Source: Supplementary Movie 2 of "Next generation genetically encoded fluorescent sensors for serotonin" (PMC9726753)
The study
The authors build genetically encoded sensors for serotonin (5-HT) by replacing the third intracellular loop of the human 5-HT1A receptor with circularly permuted GFP, and test them in cultured cells, brain slices and mice.

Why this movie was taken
It is part of the basic in vitro characterization of the original sensor (linker mutant M34). Human embryonic kidney (HEK) cells transfected with the sensor are imaged live on an upright microscope with a 40x water immersion objective and a CMOS camera. Green is the sensor's own fluorescence, the readout for serotonin binding; there is no second marker. 5 µM 5-HT is washed into the bath repeatedly; the description says the applications are indicated in the movie. Single panel. Acquired at 1 frame per second and played in fast forward. The stated real time is 120 s, but the file has about 300 distinct frames, so the exact duration is unsure. No clock or scale bar is visible in the first and last frames.

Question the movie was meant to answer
How, if at all, does the sensor's fluorescence behave during and between repeated serotonin applications?

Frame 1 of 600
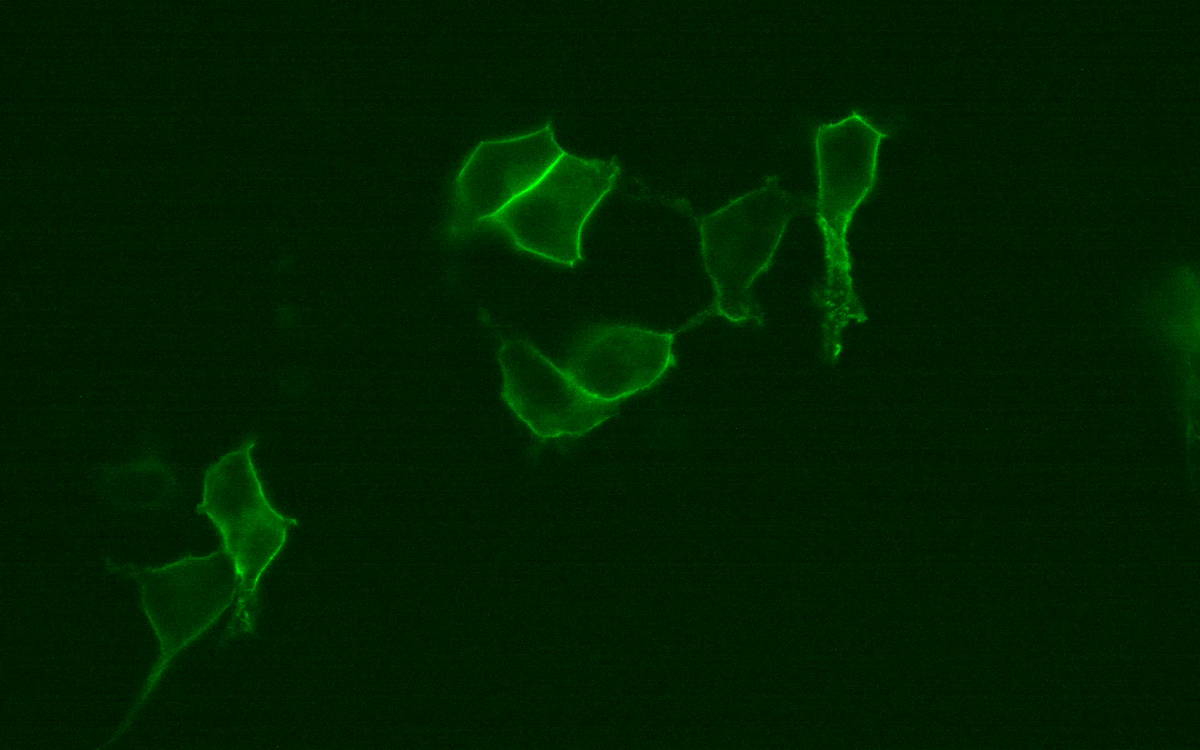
These human embryonic kidney cells have been made to display a serotonin sensor on their surface: the human 5-HT1A receptor, a seven-helix membrane protein, with circularly permuted GFP in place of its third intracellular loop. In receptors of this family, agonist binding outside the cell shifts the helices that flank this loop, especially the fifth and sixth. That movement should strain the inserted GFP and change the surroundings of its chromophore, so binding is read as brightness without needing downstream G-protein signalling. Repeated 5 µM serotonin washes will test whether the sensor responds, recovers as ligand leaves, and responds equally again, or whether it desensitizes, internalizes or bleaches.

The cells have delivered much of the sensor to the plasma membrane, which outlines each cell body and continues into thin processes and a ragged, speckled tail. The border between two touching cells is brightest, probably because two sensor-bearing membranes lie side by side there. The weaker interior signal probably combines sensor still in the secretory pathway with out-of-focus membrane. Expression differs between cells. No application is marked, so this is presumably the serotonin-free resting state, in which the sensor already fluoresces clearly; one frame cannot prove that.

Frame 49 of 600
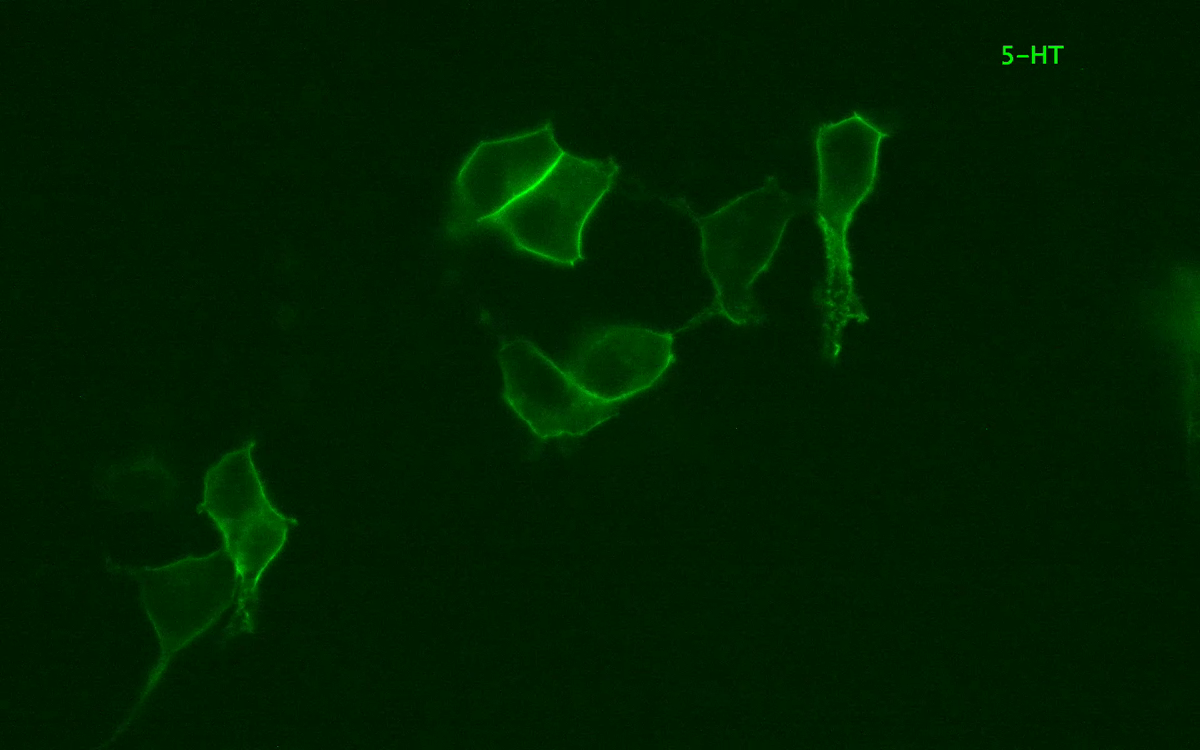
The sensor is only just beginning to respond to serotonin, and it responds by dimming. After a sag of a few percent in the opening frames, the membrane outlines held within about 1% of a steady level, in weakly and strongly expressing cells alike, and stayed there after the 5-HT mark came on at frame 30. In the last frame or two the thin, spread cell of the far cluster has lost about a tenth of its outline signal and the free edges of the lower pair and the weakly expressing cell about 5%, while the bright shared border of the upper pair has not changed. The long flat stretch argues against fast bleaching or loss of sensor from the surface.

The mark has been on for roughly 4 to 19 s of real time, depending on which stated duration is right. Native 5-HT1A receptors respond to agonists of serotonin's potency at nanomolar levels [PMC10797628], so 5 µM should occupy this sensor quickly once it arrives, if the fusion keeps that affinity. The delay is therefore probably one of delivery, as the new solution travels through the tubing and mixes into the bath. So small a change could still be noise or focus if it does not continue.

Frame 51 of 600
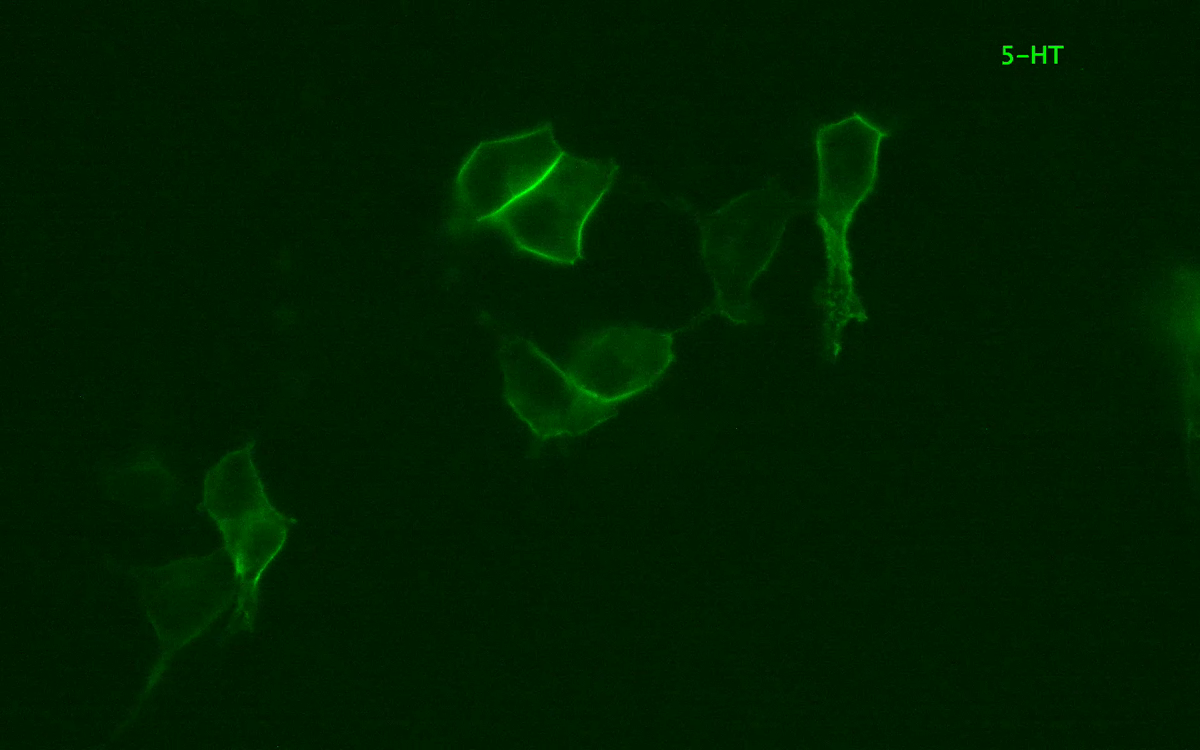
The sensor is darkening as serotonin reaches the cells. In about 0.4 to 2 s the weakly expressing cell beside the tailed one loses roughly two fifths of its outline signal, as does the spread cell in the far cluster; the free edges of the lower pair lose a third or more, the tailed cell about a fifth, and the shared border of the upper pair only about a tenth. Published sensors of this family, sDarken, dim on binding, so this is the expected direction: the receptor's helices probably move and leave the cpGFP chromophore less fluorescent.

The outlines fade in place, without widening or shifting, so defocus is a poor main explanation. The loss is too fast for internalization, which in another GPCR became visible only about 6 min after agonist [PMC6283979], and bleaching would not begin suddenly after a steady stretch.

The unequal timing probably reflects how soon ligand reaches each membrane. The upper pair's junction may be shielded because two receptor-rich membranes face each other across a narrow cleft; a little of its core is near the display limit, which could hide a small part of the change.

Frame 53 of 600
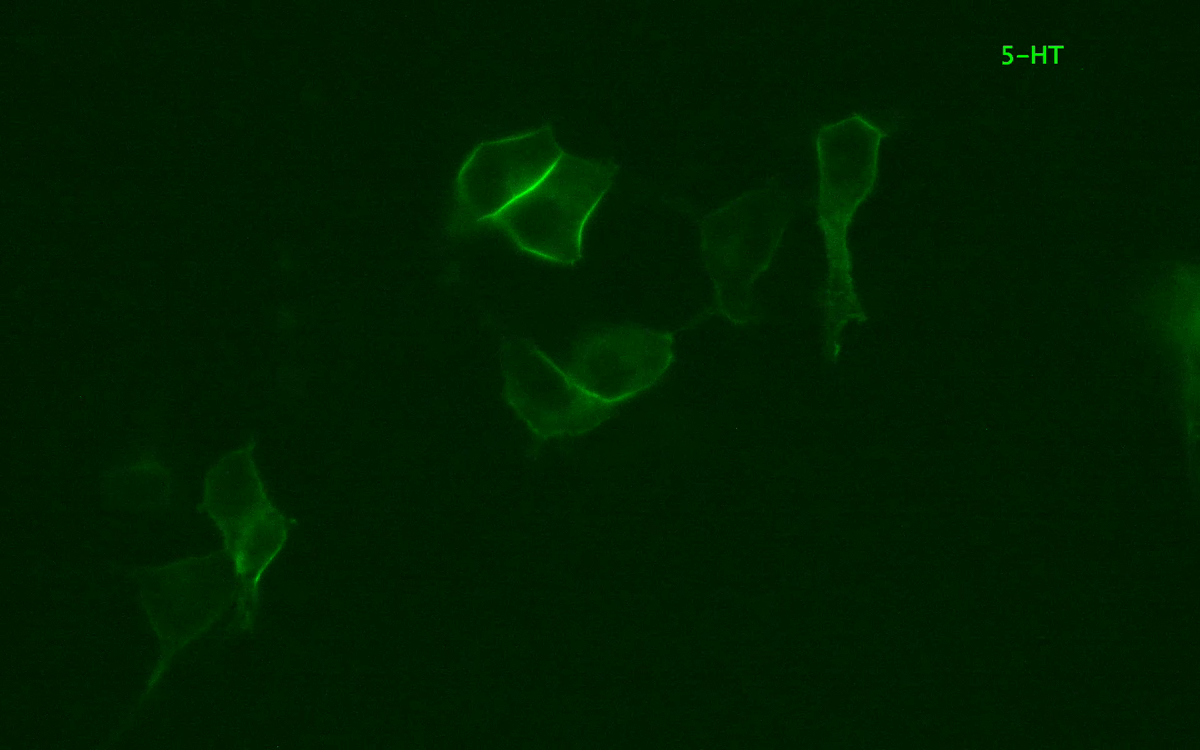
The sensor keeps darkening as serotonin spreads to more of the membrane. In another 0.4 to 2 s the tailed cell loses about a third of its remaining outline signal and its tail fades from distinct speckles toward a smooth haze; it has now lost about half its starting brightness. The thin processes of its weakly expressing neighbour nearly vanish, and that cell and the spread cell of the far cluster are already close to a low. The upper pair's outer edges have begun to follow, down by about 30% in all, while its junction has lost only about 16%.

The tail's speckles are probably small folds or patches of surface membrane, so they should fade into the unresponsive haze as surface receptors bind ligand. A faint, out-of-focus cell in the far cluster dims as well, which fits one response shared by the whole field.

The cells thus differ in when they respond rather than in whether they do. Delivery around each cell, and hindered access to the junction's cleft, could both produce this order.

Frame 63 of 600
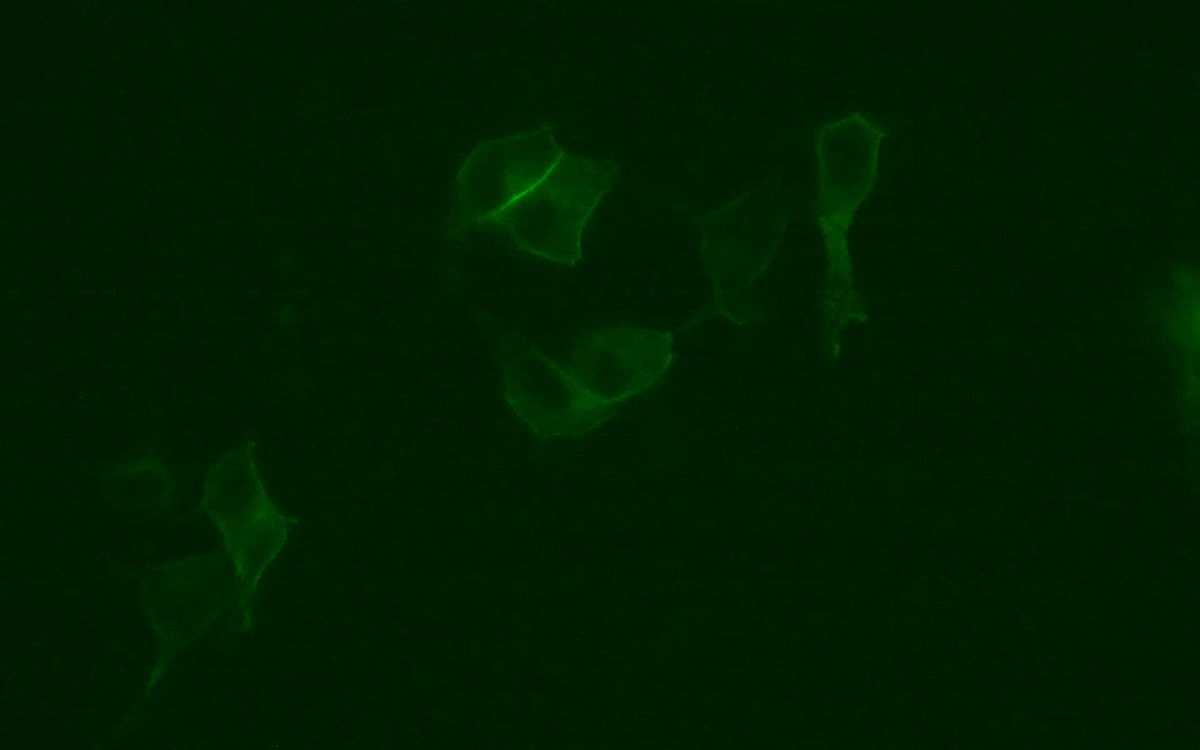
The sensor has reached its dark state across the field, as serotonin now occupies receptors in the slow membranes too. Over roughly 2 to 10 s the upper pair's outer edges halve, and its junction, which had lagged, fades steadily by almost as much, while cell shapes stay in place. Exposed outlines have now lost about 60 to 65% of their starting signal, and the junction a little under 60%. The weakly expressing cells and the tailed cell, which fell first, lose less in this interval because they were nearly finished.

Probably the helix movement leaves the cpGFP chromophore in a less fluorescent state, perhaps by opening it to water or protonation. The hazy interiors lose less than 40%, as expected if serotonin, mostly charged, reaches surface sensor but little of the internal pool. The junction's fall is slower as well as later, taking about twice as long as a free edge's, which suits hindered access to the cleft better than a display limit that touches only its brightest core.

The 5-HT mark has just gone off, but the membranes have not recovered; residual ligand probably keeps them occupied. Recovery after washout would rule out bleaching.

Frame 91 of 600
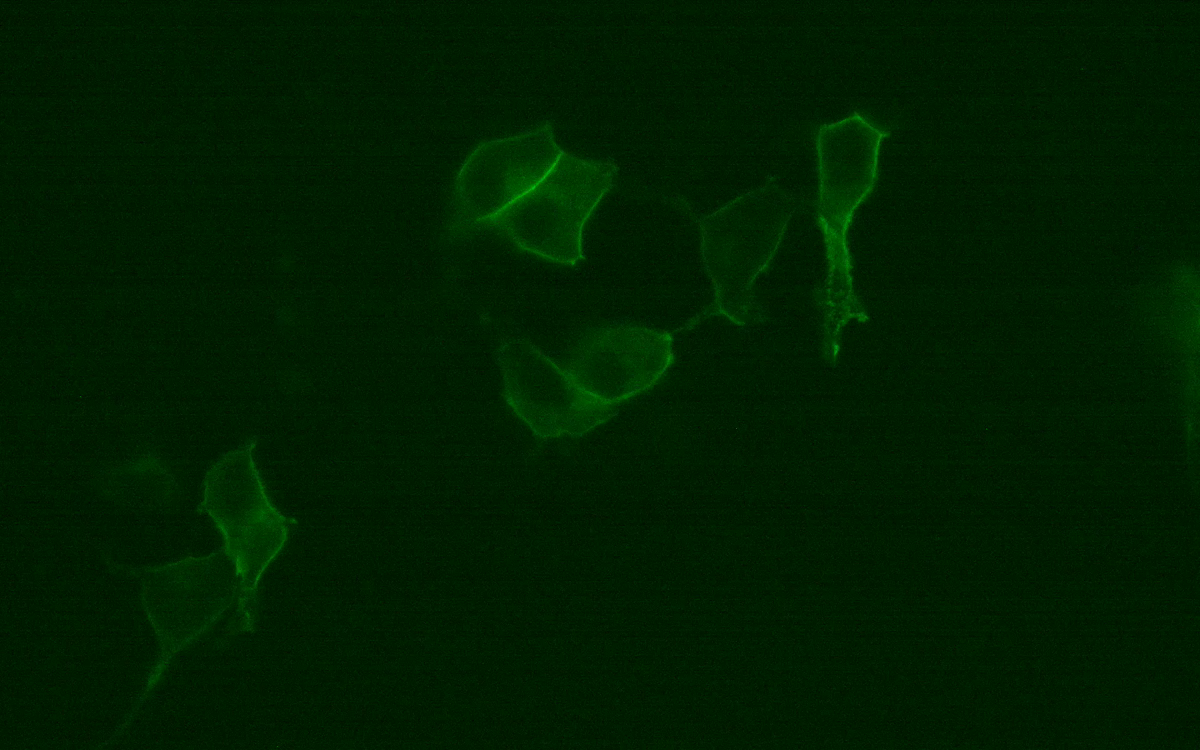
The sensor is recovering its fluorescence as serotonin washes away, so the darkening was largely reversible. Over roughly 6 to 28 s with no 5-HT mark, membrane outlines stay low at first and then brighten. Most of the rise comes late, when the tailed cell climbs by almost half in a few frames, together with its weakly expressing neighbour and the nearest end of the lower pair. The upper pair and the far cluster rise more gently. Serotonin is probably leaving the receptor's binding pocket, letting the helices relax and returning the cpGFP to its brighter state; the slow start fits ligand lingering in the bath.

Bleached chromophores would not return, and recycling or new delivery of internalized receptors would normally take minutes, so neither explains the return.

The tail's speckles stand out from the haze again as surface receptors brighten. The junction of the upper pair has gained about a quarter from its low, a smaller proportion than the free edges, so ligand may clear slowly from the cleft. The tailed cell stands at about 65% of its starting level and most other outlines at about 55%, so recovery is far from complete.

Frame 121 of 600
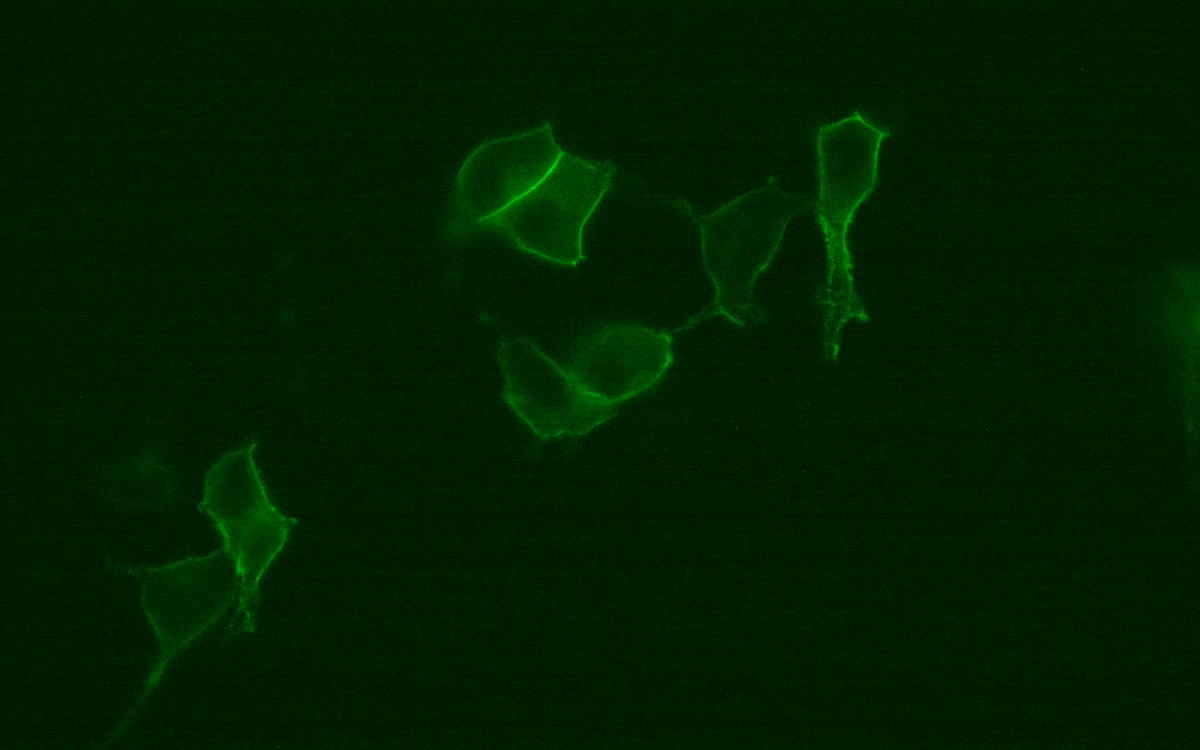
The sensor keeps recovering in the absence of a 5-HT mark, gradually and across the whole field. Over roughly 6 to 30 s, the far cluster, the lower pair, and the outer edges of the upper pair brighten by about a quarter to two fifths. The junction takes part, gaining about a quarter. The tailed cell first slips back by nearly a tenth and then resumes its climb, and its weak neighbour and the near end of the lower pair pause too. Washout there was probably uneven, as if some serotonin-bearing solution passed these cells again, though a brief focal change could contribute to so local a dip.

The tailed cell and other exposed outlines now stand at about 70 to 80% of their starting level and the junction at about 70%, so no cell has finished. Since every cell carries the same sensor, the staggering probably reflects how fast serotonin clears around each one, as well as its slow release from the receptor. Processes and free edges stay sharp while they brighten, which strengthens the case for reversible binding; equal responsiveness awaits the next application.

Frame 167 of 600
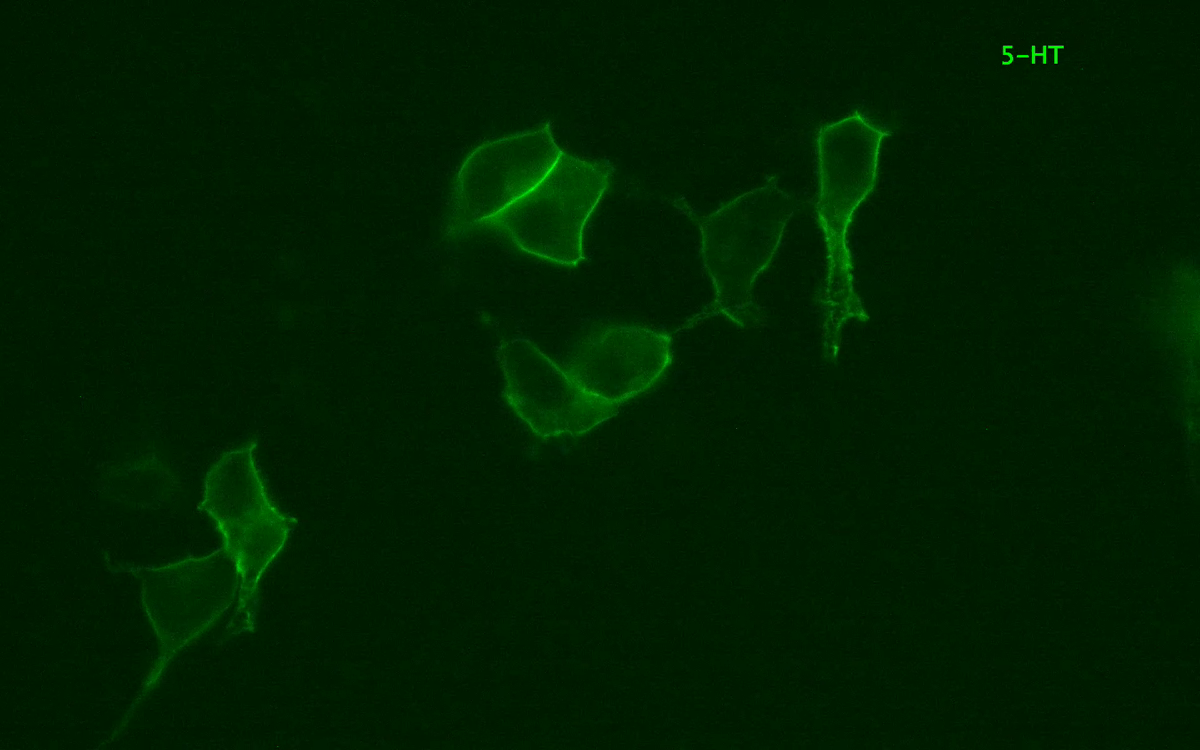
The sensor is still gaining fluorescence, now slowly, and has not yet visibly responded to the second serotonin application. Over roughly 9 to 46 s, the exposed outlines of the tailed cell, its weak neighbour, the lower pair and the far cluster rise to about 90% of their level before the first serotonin. The upper pair reaches only a little over 80%, junction included, and is still creeping upward. Recovery that slows without quite stopping is what the last occupied receptors would produce as ligand washes out.

The 5-HT mark returned at frame 150 and has been on for about 3 to 17 s, just within the lag seen the first time, so serotonin is probably still travelling and mixing into the bath.

Most of the sensor evidently remained at the surface and fluorescent. The missing 10 to 20% is probably mainly receptors that have not yet released ligand, but a small loss to internalization, bleaching or focus cannot be separated from this. Because the next response will start from a lower level, its size must be judged against this level as well as the first.

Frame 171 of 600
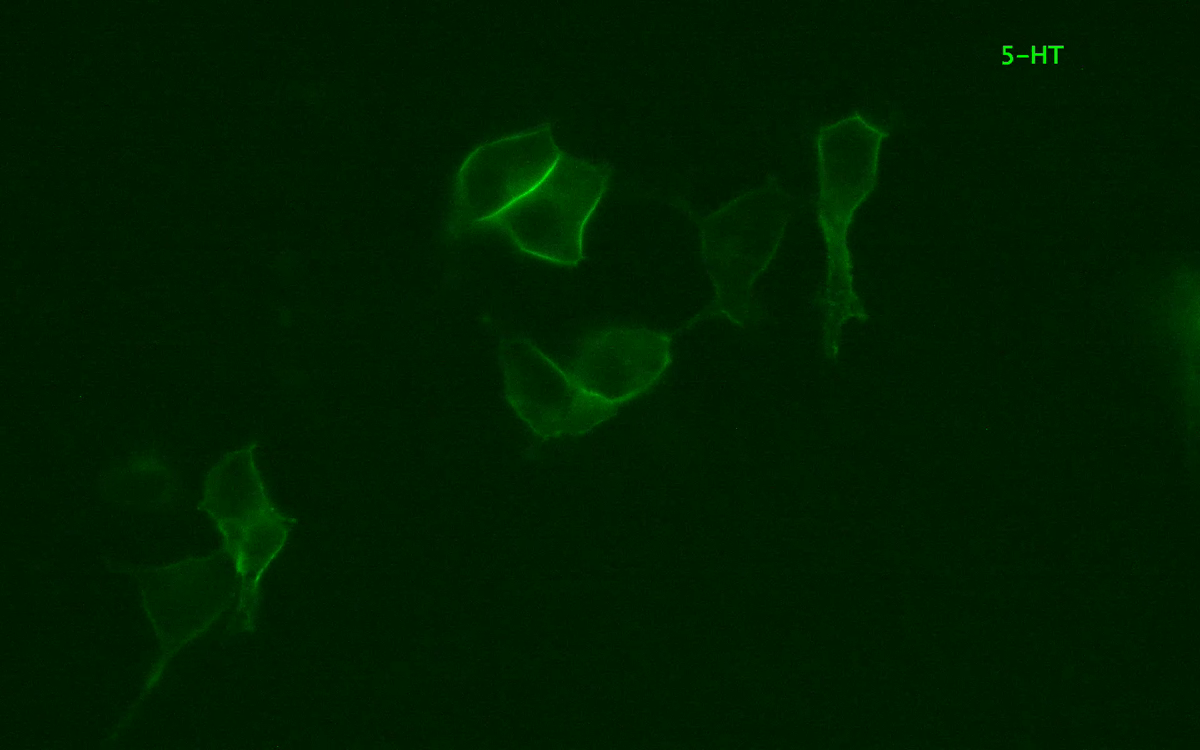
The sensor is responding to serotonin a second time, so earlier binding has not left it unable to respond. Over roughly 1 to 4 s, membrane signal falls smoothly in every cell. The tailed cell's weak neighbour, the spread cell of the far cluster and the lower pair's free edges lead; the tailed cell follows about a frame later, and all have already lost 40 to 50%. The upper pair lags again, its outer edges down by about a quarter and its junction by about an eighth, while the hazy interiors of the lower pair fade less.

The drop begins 18 frames after the 5-HT mark appears, as the first did within about a frame, and the same membranes lead. A lag this constant fits a fixed delivery time, and the steep fall suggests quick binding once ligand arrives. The repeat of the order points to a stable property of the dish, such as the path of the flow or the shelter of each membrane. The dimming is unfinished, so response size, and hence partial desensitization, cannot yet be judged.

